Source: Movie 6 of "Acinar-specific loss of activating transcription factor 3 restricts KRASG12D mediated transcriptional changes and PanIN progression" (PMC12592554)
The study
The authors ask whether the stress-response transcription factor ATF3 has a role within pancreatic epithelial cells during the early stages of pancreatic cancer driven by oncogenic KRAS G12D. They compare mouse cells and tissue expressing KRAS G12D with or without ATF3.

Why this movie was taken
It shows the genotype with ATF3 intact (Ptf1a-creERT/+ KRAS G12D/+); a companion movie shows cells lacking ATF3. The organoid lines were established from mouse pancreas two weeks after cerulein-induced injury. Here cells are in an organotypic culture, seeded on top of a layer of Matrigel (6000 cells per well) rather than embedded in it. Single panel, label-free greyscale live imaging on an Incucyte S3, with no fluorescent marker. Images were taken every 4 h; the printed clock runs from 0 d to 5 d. Scale bar 400 µm; the printed field is 1.75 x 1.29 mm.

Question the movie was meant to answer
How do KRAS G12D cells with ATF3 grow, and what form do they take, when cultured on a Matrigel layer over five days?

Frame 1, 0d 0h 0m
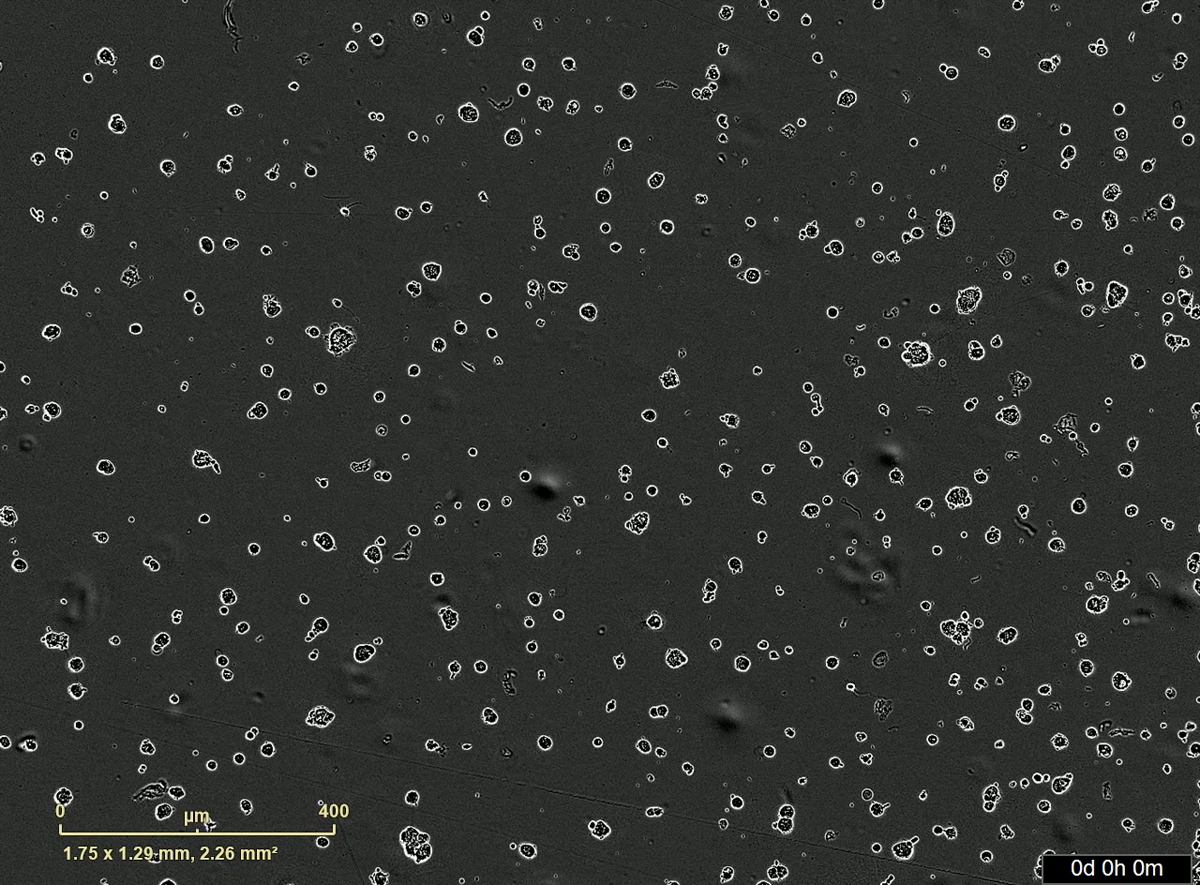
These are pancreatic epithelial cells carrying oncogenic KRAS G12D, with the stress-response factor ATF3 intact. Ptf1a-creERT is known to target acinar cells in the adult pancreas. After cerulein injury, KRAS G12D keeps such cells from regaining acinar identity and holds them in a duct-like, proliferative state that can progress to precursor lesions. ATF3 is induced by injury and probably helps set that state.

Matrigel supplies laminin and collagen IV, a stand-in for basement membrane. Epithelial cells normally bind it through integrins, use that contact to survive and orient their polarity, and divide into cohesive, often hollow spheres. Seeded on top, each cell has matrix below and medium above, so it can round up into an organoid, spread as a sheet or invade. The experiment tests which form these cells take, and how fast they grow.

For now the cells have only just been plated. Most are single and rounded, roughly 10–20 µm across, with a few doublets and lumpy clumps up to about 45 µm that are probably incompletely dissociated organoid fragments. None has clearly spread, and no lumen is evident. Some ragged, low-contrast bodies may be dying cells or debris, so not every particle will found a colony.

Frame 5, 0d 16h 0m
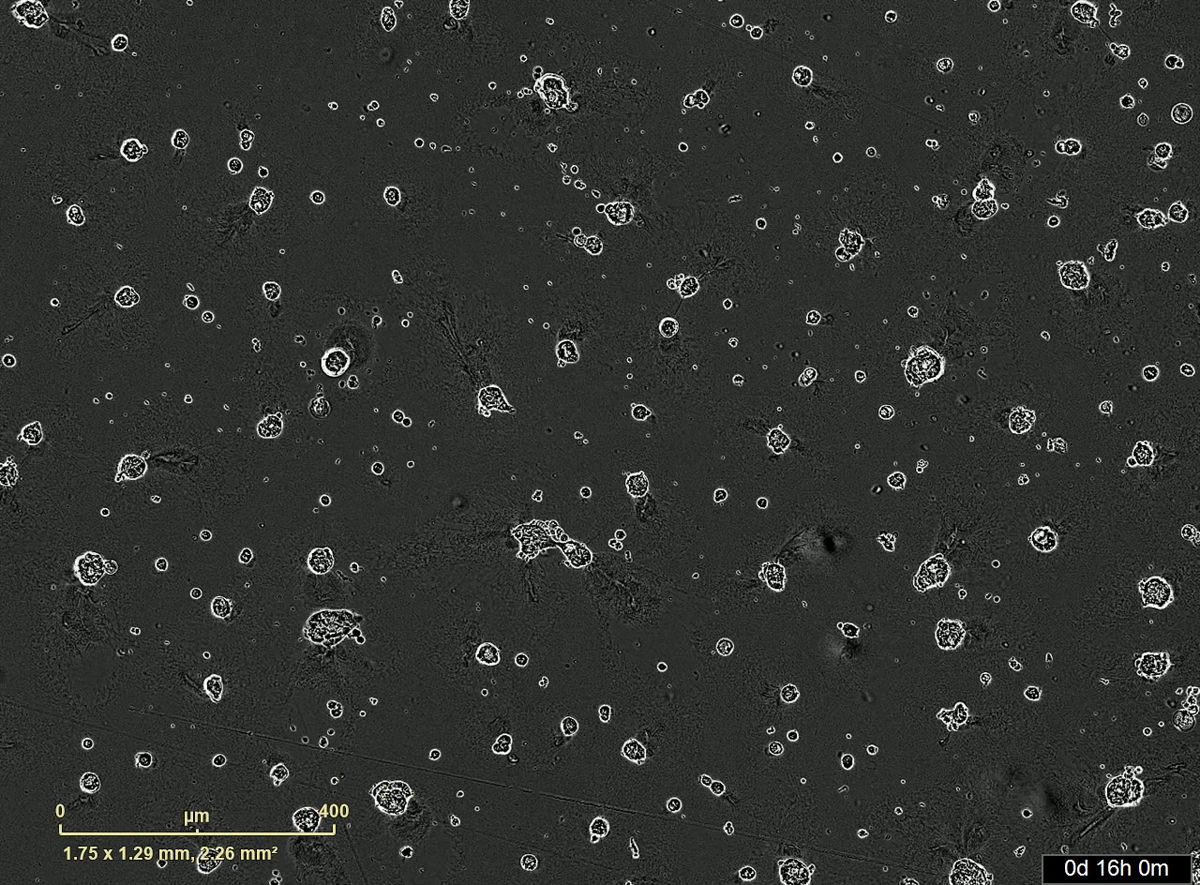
The cells are engaging the matrix and gathering into cohesive clusters. Discrete bodies fall from about 350 to 190 over 16 h, and those of single-cell size from about 240 to 100, while compact multicellular bodies appear. Most of these are still 25–40 µm across, about twenty reach 40–60 µm, and a few irregular masses approach 90 µm or more. Sixteen hours allows roughly one division at most, so falling numbers with rising size probably owe more to neighbours meeting and adhering, perhaps through E-cadherin, than to proliferation. The clusters are motile enough for this: those that can be followed shift about 6 µm per hour between frames. Death or detachment of some single cells may also thin the population.

From about 8 h, and more clearly by 12–16 h, faint streaks fan out from many clusters, sometimes for 100 µm or more. Probably actomyosin contraction, transmitted through integrins, is pulling the Matrigel into aligned folds; thin protrusions or tracks left by moving cells could look similar. In the centre, two clusters have joined through a narrow bridge, with streaks spreading from both ends. No cluster shows an obvious lumen or broad spreading into a sheet.

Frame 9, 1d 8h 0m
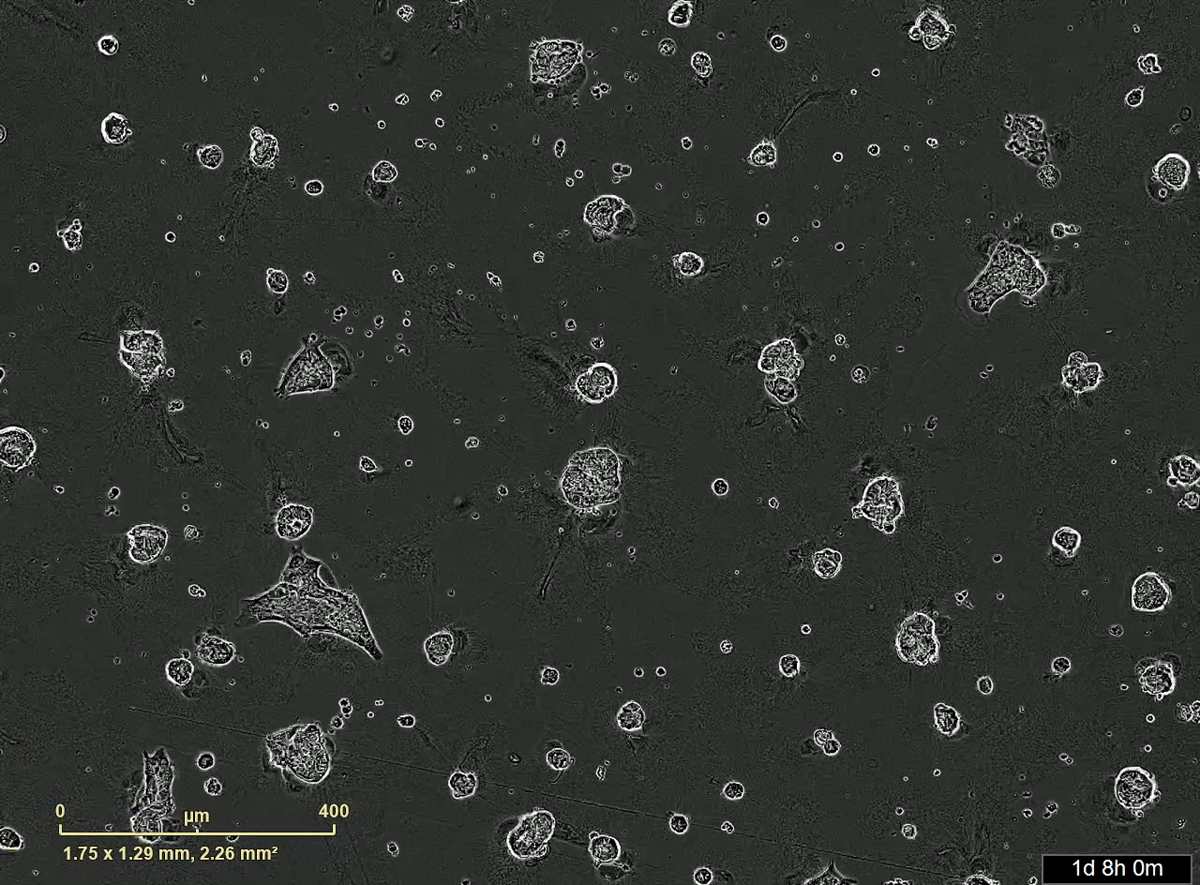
Some clusters now flatten and spread as cohesive islands while most are still rounded. An irregular mass in the lower left becomes angular by 20 h, takes in the rounded cluster above it by 1d 0h, and widens from about 85 µm at 16 h to 210 µm, ending with pointed corners joined by concave edges. That outline suggests adhesions anchoring the corners while actomyosin cables pull the edges between them inward. No cells scatter from it, so cell–cell junctions probably hold. Such rapid widening must combine flattening and recruitment, with any division added. A second island in the upper right spreads later, from about 28 h, and by 32 h appears to have merged with the rounded cluster beside it.

The bridged pair in the centre has rounded into one compact body by 20 h, which supports fusion as a route to growth, and it then enlarges to about 90 µm. Clusters keep moving, typically 5–6 µm per hour, which brings neighbours into reach.

Why some clusters spread first is unclear. Local matrix thickness, contact with stiff plastic beneath, cluster size, recent fusion or differing KRAS-driven motility could each contribute.

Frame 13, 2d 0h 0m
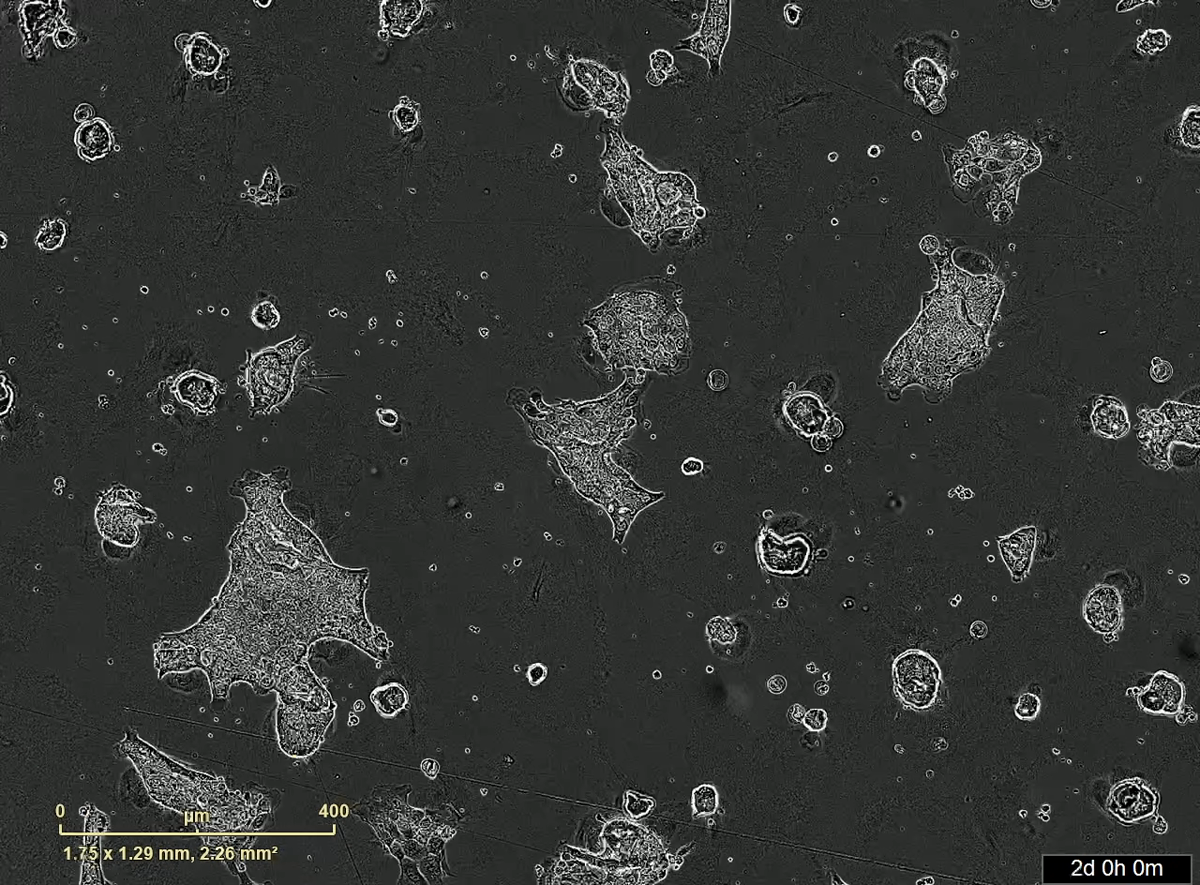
Spreading has become the dominant way these clusters enlarge, and the islands keep growing by absorbing neighbours. The lower-left island takes in two more clusters by 16 h of day one, one from above that had moved more than 100 µm to reach it and one at its lower corner. It then joins the rounded cluster below between 20 h and 2 d, where this remains a distinct lobe. The island widens from about 200 to 350 µm and stays cohesive, so junctions must form quickly between clusters; proliferation probably adds cells too.

The rounded form is reversible: the central fused body elongates by 12 h and flattens into a concave-edged island, and the cluster above it spreads after 12 h and touches it by 2 d. Rounded and spread clusters therefore differ in timing, at least in these cases. Growing integrin adhesion and Rac-driven protrusion may tip the balance against cortical tension.

Others stay compact. To the right, two clusters fuse by 16 h, round up, then become deeply indented by 2 d, from contraction or perhaps collapse of a cavity.

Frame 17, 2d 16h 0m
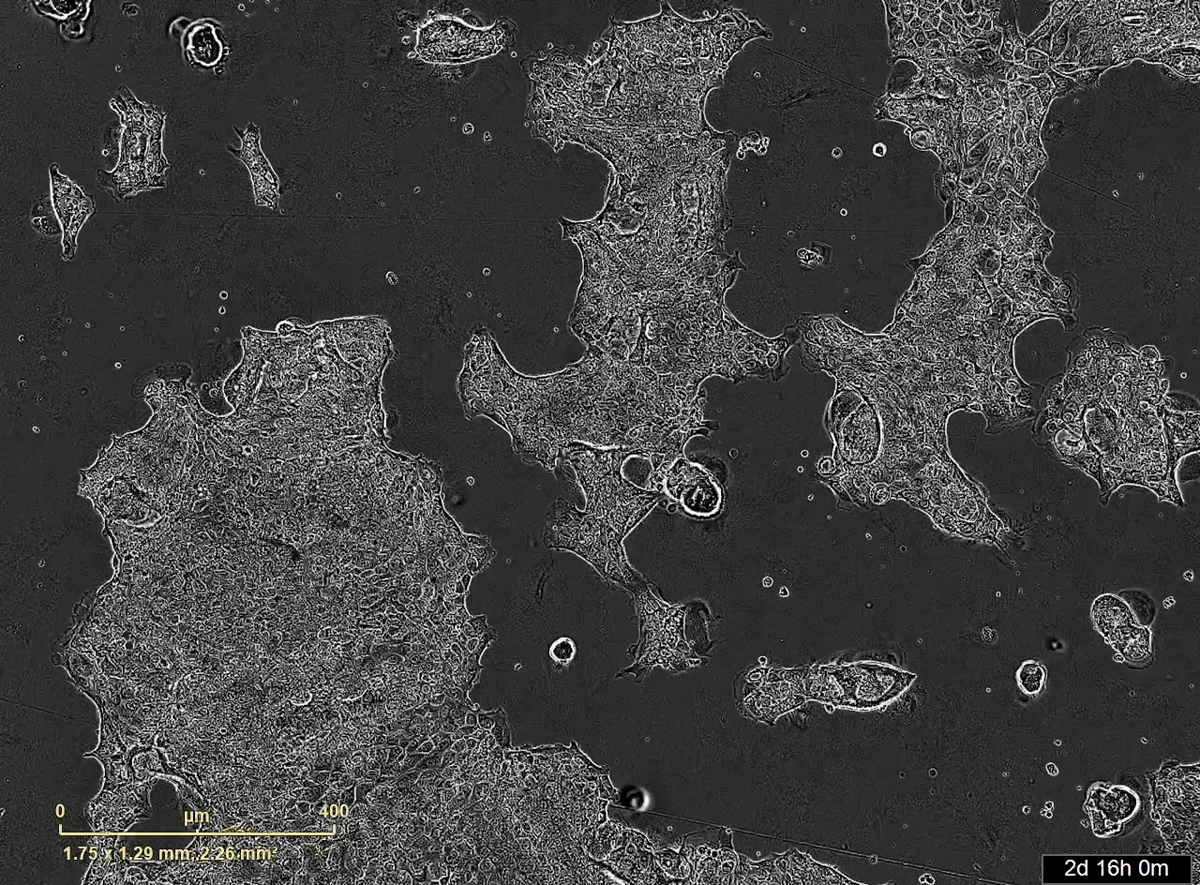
The islands are now joining into continuous epithelial sheets, as contact between neighbours bridges the gaps faster than division alone could fill them. By 2d 8h the large lower-left island has linked with clusters above and beside it and with the sheet below, and by 2d 16h it is about 600 µm wide. The central clusters form one strand by 2d 8h and then broaden, while the right-hand island joins those above it.

From about 2d 4h the large island's free right margin advances roughly 10 µm per hour, consistent with collective crawling plus proliferation. Concave bays fill in, and pavement-like cell outlines appear near the margin, suggesting a thin, junction-bound layer.

Compact clusters are also absorbed: one remains a distinct rounded body within the right-hand sheet. The indented cluster re-rounds by 2d 4h, indents again, then meets the central strand, so its indentation was not lasting collapse. Clusters still isolated elsewhere support timing and contact, rather than fixed cell types, as the main difference.

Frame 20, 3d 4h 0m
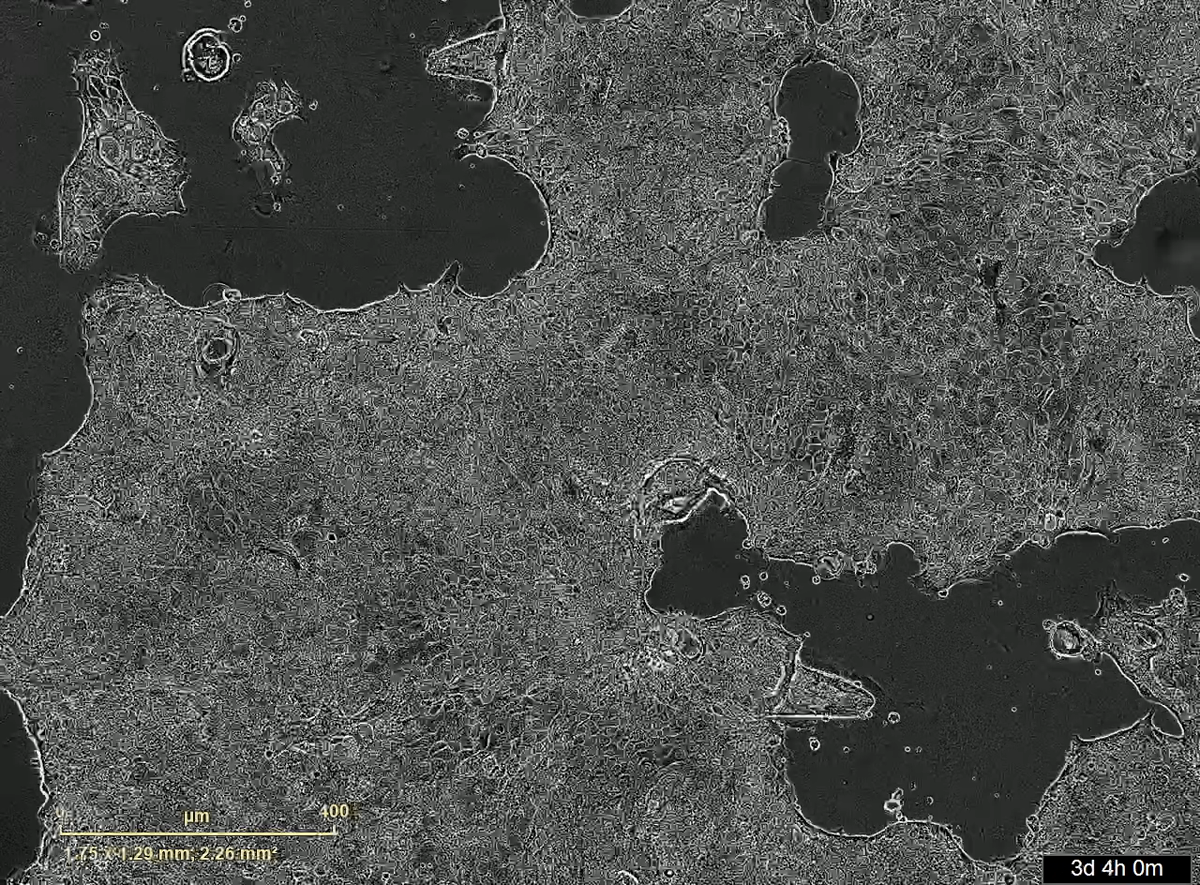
The separate islands have become one continuous epithelium, covering roughly four-fifths of the field, up from about half. By 2d 20h the left island meets the central strand and the central and right sheets join; by 3d 0h all three form one sheet. Expansion across the edges of the field, flattening and proliferation probably all contribute.

Enclosed or narrow gaps close faster than some open margins advance. A hole about 130 µm wide, surrounded by 3d 0h, is sealed by 3d 4h, requiring about 15 µm per hour from each side, whereas the left outer margin averages only about 5. Many margins have changed from spiky to smooth arcs, suggesting a contractile actomyosin cable, as in epithelial wounds, probably alongside crawling.

Absorbed clusters behave differently. The rounded body in the right-hand sheet shrinks and flattens into it by 3d 0h. The previously indented cluster, joined to the central strand since 2d 16h, instead stays as a refractile mass on the sheet's rim, with a curved fold forming beside it by 3d 4h. An untouched spheroid at upper left stays round. Contact may promote spreading, but it does not guarantee it. No obvious single-cell dispersal appears at the margins, implying junctions hold.

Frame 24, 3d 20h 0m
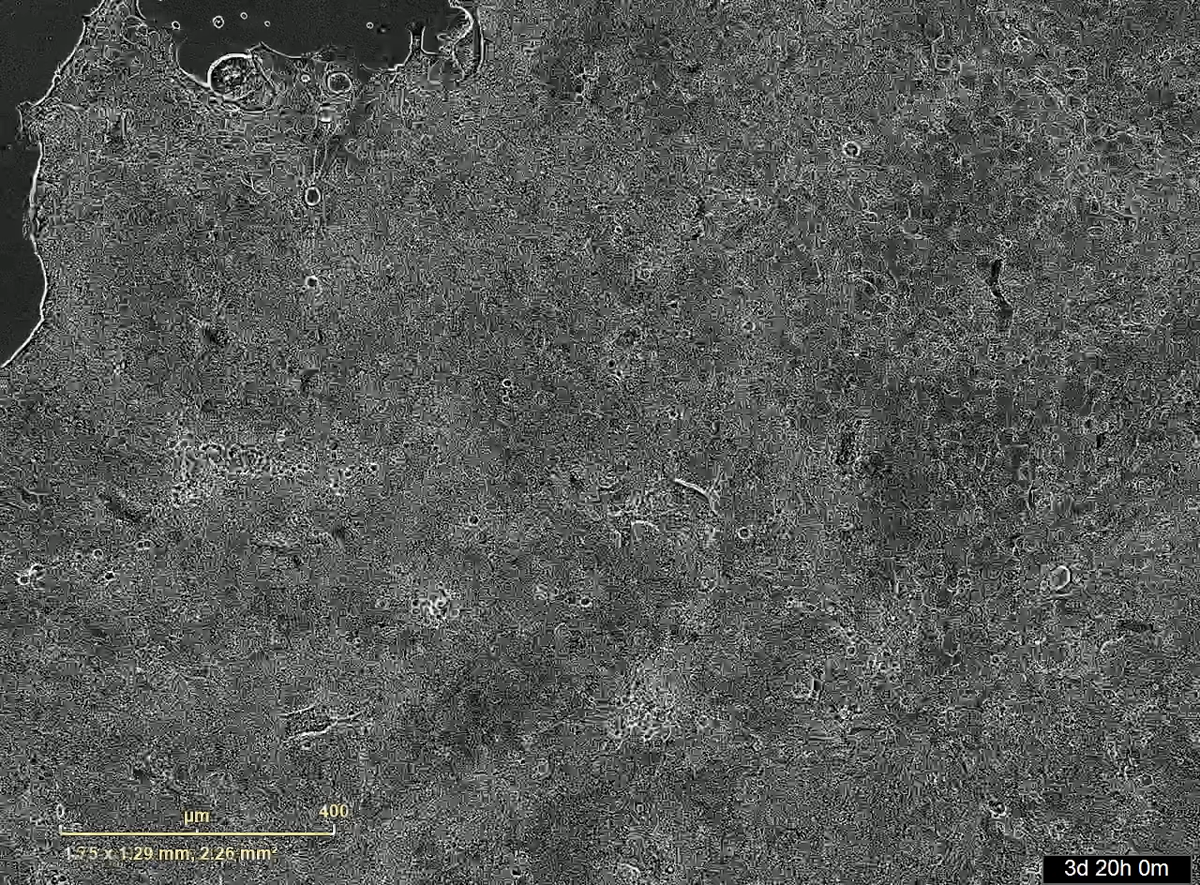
The epithelium is sealing its last internal gaps, and coverage has risen to about 97%. The two-lobed upper gap shrinks to a small hole by 3d 8h and is gone by 3d 12h. A pocket beside the previously indented cluster also closes by 3d 12h; the fold arching round both leaves two bright curved ridges in the sealed sheet. The lower-right gap rounds up, then narrows across its short axis from about 280 to 70 µm between 3d 12h and 3d 16h, roughly 25 µm per hour from each side, or about 13 averaged round its edge, before closing by 3d 20h. In other epithelia, edges that curve around a gap move fastest and carry the strongest actomyosin cable (PMC4510701), so a contractile ring working with crawling would fit. The open left margin advances only about 8 µm per hour at most.

At upper left, the sheet joins the larger island by 3d 8h, then incorporates the smaller cluster. It reaches the spheroid by 3d 16h, but the spheroid is still round at 3d 20h, so contact does not guarantee prompt flattening.

Scattered rounded, refractile bodies are present in the sheet by 3d 8h and form clear patches by 3d 16h. They could be dividing cells, cells extruded by crowding, dying cells or vacuoles.

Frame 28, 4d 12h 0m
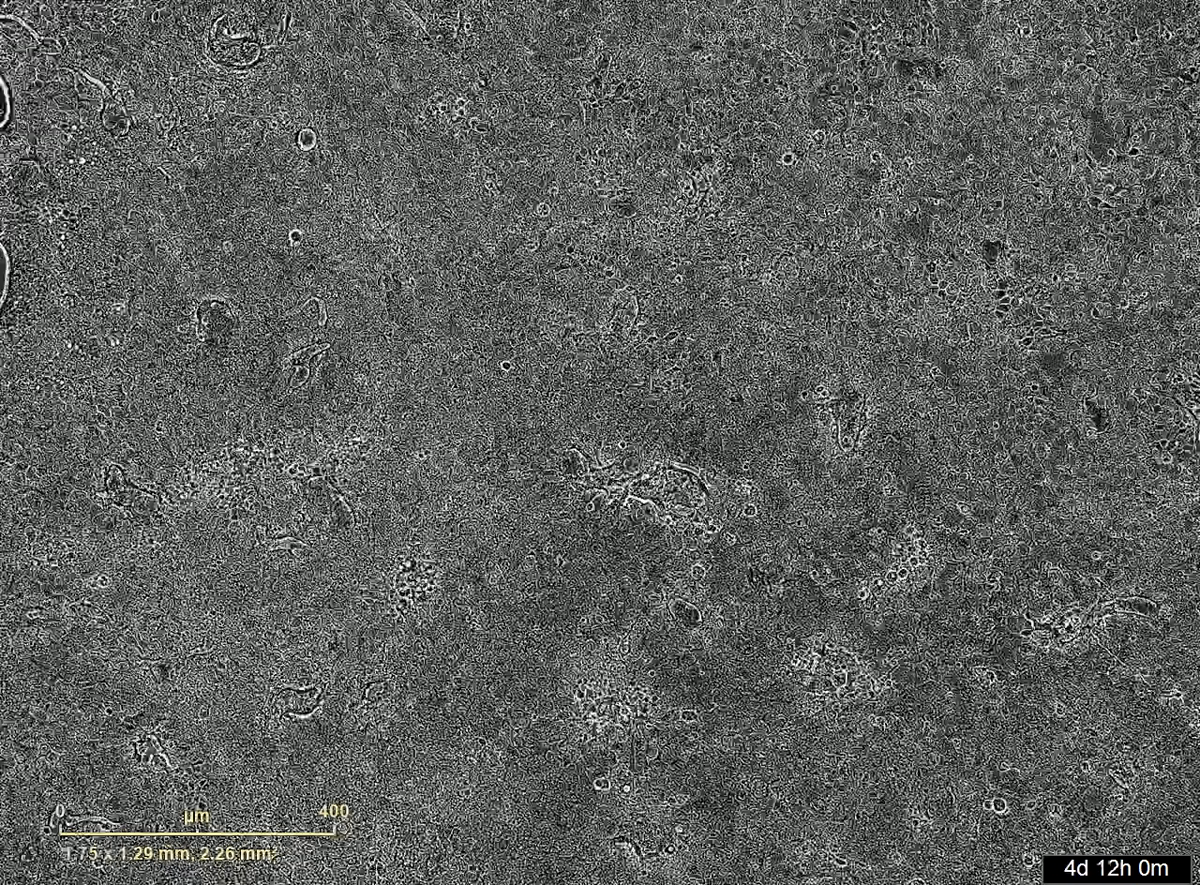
With almost no free surface left in view, the epithelium now seems to be changing shape locally rather than spreading. The upper margin leaves the field by 4d 4h, advancing roughly 12 µm per hour at first, while the left margin creeps at about 4–5 µm per hour until only short arcs remain. The upper-left spheroid is enclosed by 4d 0h and becomes a wrinkled oval within the sheet, fainter at 4d 4h but outlined again by 4d 12h.

Raised or folded foci appear at other sites too. The two curved central ridges, left where the pocket beside the indented cluster closed, persist until 4d 4h. By 4d 8h they join into a granular oval about 120 µm across, and by 4d 12h the whole focus is about 230 µm long. Incompletely flattened clusters and trapped folds may therefore seed such foci. Continued KRAS-driven division in a confined layer could add buckling or piling up; fluid-filled doming or growth into Matrigel could look alike, as focal depth is unknown.

Some patches of rounded bodies last the full 16 h, far longer than one mitosis. Extruded or dying cells, vacuoles or small cysts therefore fit better than synchronous division. No broad tearing or detachment occurs, so junctions and anchorage still hold.

